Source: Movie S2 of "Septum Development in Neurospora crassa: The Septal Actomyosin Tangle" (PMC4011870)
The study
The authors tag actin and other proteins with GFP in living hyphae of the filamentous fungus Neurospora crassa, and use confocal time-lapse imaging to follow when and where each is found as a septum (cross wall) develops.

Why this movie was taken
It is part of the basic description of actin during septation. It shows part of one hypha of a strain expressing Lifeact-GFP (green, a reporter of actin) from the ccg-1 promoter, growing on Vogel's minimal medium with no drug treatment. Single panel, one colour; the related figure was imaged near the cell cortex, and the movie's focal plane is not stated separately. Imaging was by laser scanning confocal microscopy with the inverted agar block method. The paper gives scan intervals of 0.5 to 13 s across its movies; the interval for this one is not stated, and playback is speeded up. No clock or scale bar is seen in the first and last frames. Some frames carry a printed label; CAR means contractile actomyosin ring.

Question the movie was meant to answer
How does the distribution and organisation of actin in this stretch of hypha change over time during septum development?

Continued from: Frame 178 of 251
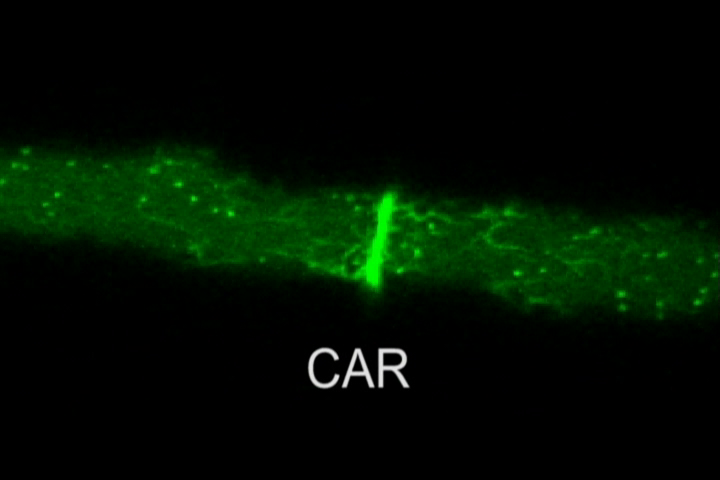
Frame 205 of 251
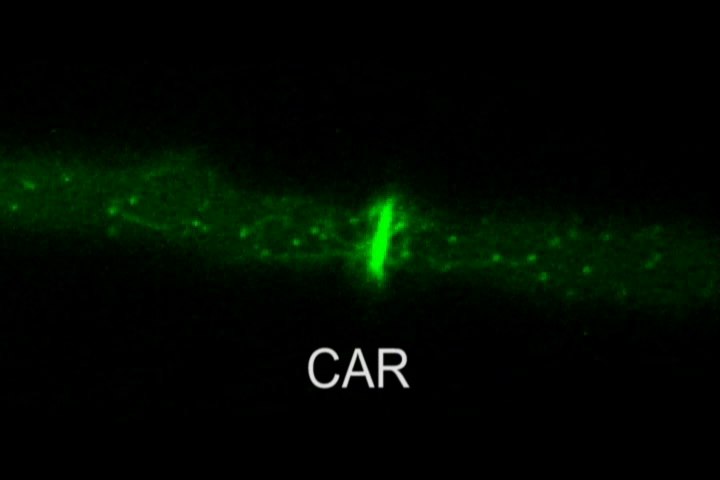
The CAR now seems to become an active centre: it first gains actin and sprouts short, curved filaments on both sides, then slims again. The bar thickens by more than half early on, especially toward one flank, and filaments replace the old outer loop and wavy cable, so I should no longer treat all the actin beside the ring as tangle residue. Formins at the septation site probably nucleate these filaments, which could guide vesicles bringing membrane and wall synthases.

Later, bright patches cluster within a short distance of both faces. In Neurospora and other fungi, cortical patches carrying Arp2/3 and fimbrin mark endocytosis (PMC3365027), which could recycle membrane beside an ingrowing septum.

The bar ends up about a sixth shorter, but this is not good evidence of constriction. The hypha's own visible width shrinks by nearly the same proportion, and Lifeact dims along the whole hypha at the end. A focal plane moving closer to the near cortex, where it cuts a narrower slice, would shorten ring and hypha together and would also hide some flanking filaments. The ring still spans the width of hypha in view.

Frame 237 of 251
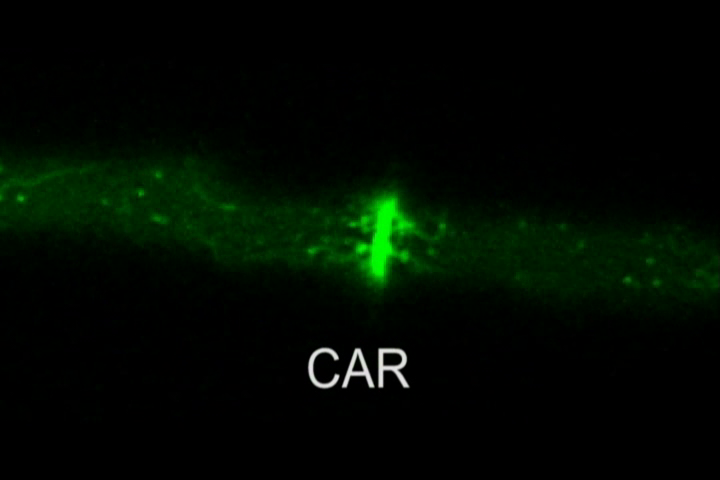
The CAR stays in an active, maintained state rather than closing quickly: the ring keeps its position while short-lived actin assembles and disappears along both faces. The bar thickens for a time, which suggests continued recruitment, perhaps through formins, but it has slimmed most of the way back by the end, and attached filaments exaggerate its width. Its length recovers, then drifts back to about where it began. The recovery comes with a slightly wider, brighter view of the hypha, so it tells little about constriction.

Patches first crowd beside the ring, mainly on its outer face, where a lengthwise cable along one flank leads up to a bright knob on the ring. Longer curved or branched cables then reach out from the other flank on the inner side and are gone a few frames later, before short, bright-tipped projections cover both faces. This turnover fits local formin-built cables, which could deliver wall-building vesicles, alongside Arp2/3-dependent endocytic patches, probably recycling membrane. Lifeact cannot show either cargo. Farther from the ring, patches come and go on both sides, without a lasting loss, so the clustered actin near the septation site is the steadier feature.

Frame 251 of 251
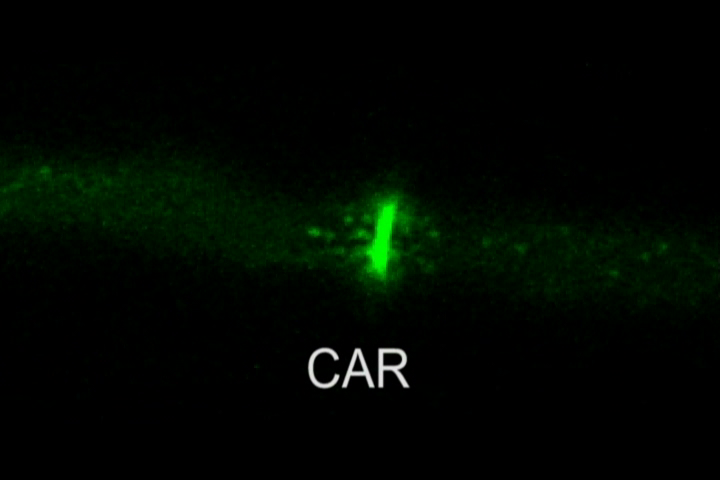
The CAR persists to the end of the movie while the actin around it shifts from attached projections toward separate patches. The bright-tipped projections on both faces shorten or disappear, leaving a loose cluster of spots, somewhat more on the outer side. One spot appears a short distance out and then stays in place, as expected for a membrane-fixed, probably endocytic patch. Meanwhile, a thin lengthwise cable briefly reaches the ring along one outer flank and then fades, a possible formin-built track for vesicles. Farther toward the outer end, a wavy cable straightens before it too weakens, so cables still turn over away from the septation site.

The ring keeps its position and ends about a tenth shorter. This time the hypha's visible width barely changes, so the ring shortens relative to the hypha for the first time. That is what the start of constriction would look like, with myosin narrowing the ring. It remains tentative, because Lifeact dims along the whole hypha and the movie stops there. The movie thus shows a dispersed tangle becoming a stable ring with a dynamic actin zone around it, but not the finished septum or its pore.

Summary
The hypha builds its septation ring by contracting and pruning a loose cortical actin network, the septal actomyosin tangle. Times are movie frames because the scan interval is unknown, and held images at about frames 74–103 and 146–176 interrupt playback. At frames 1–3 Lifeact is weak and dispersed. By frames 21–43 cables form a dense mesh along a long stretch, probably through formin-driven assembly and bundling. From about frame 40 the mesh slides inward from both ends toward a nearly fixed central point, as expected if myosin pulls a linked sheet. A transverse band appears there by frame 79 and tightens by frame 111. The inward flow continues while the belt narrows, slows by about frame 127 and stops near 130; cables at the margins, and then the rest, disappear in place. A thin bar remains. The CAR label appears at frame 146. The ring then persists to frame 251, while cables and patches turn over beside it. Wall ingrowth and the pore are not shown.

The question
Actin changes from a dispersed cortical tangle into one compact transverse ring, then remains there with a dynamic flanking zone. The movie answers clearly for the order of organisation: tangle (frames 21–67), broad band with attached mesh (79–111), narrow bar (127–146), and persistent ring with short-lived projections and patches (205–251). It answers only partly for septum development as a whole. Most of the ring's shortening after frame 178 is matched by narrowing of the visible hypha, so focus can explain it. Only the last tenth or so, after frame 237, is not matched, and it may be the start of constriction. Rates cannot be given without a time scale; in other Neurospora recordings the tangle appears more than 5 minutes before constriction and coalesces after 2–3 minutes (PMC3998894). Lifeact alone cannot identify the motor, nucleators or severing factors, and focus changes limit comparisons of actin amount.

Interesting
First, the mesh converges from both sides on the place where the ring forms, well before a transverse band is seen there. The dense oblique band at frame 52 is not a failed site: it is carried inward, turns upright and becomes the thinner second band beside the ring. I am confident of the movement, not of what sets its centre. The network may contract toward an existing cortical mark, or simply toward its own middle. Imaging Lifeact with the anillin BUD-4 or RHO-4, which act upstream of the ring (PMC3998894), would show whether a mark comes first.

Second, hauling and filament loss overlap: inward flow (about 40–127) continues while the margins fade, and loss in place dominates only near the end (about 127–141). Diffuse Lifeact rises at the outer end, but focus could contribute, so I am only moderately sure of severing. Photoconverted actin would track filament fate, and conditional myosin II or cofilin mutants would test each step.

Third, patches and brief cables cluster beside the finished ring, at times more on its outer face. They may couple membrane recycling to wall delivery; the clustering is clear, its function and sidedness uncertain. Fimbrin, FM4-64 and chitin synthase imaging, with Arp2/3 or formin inhibition, would test this across many septa.

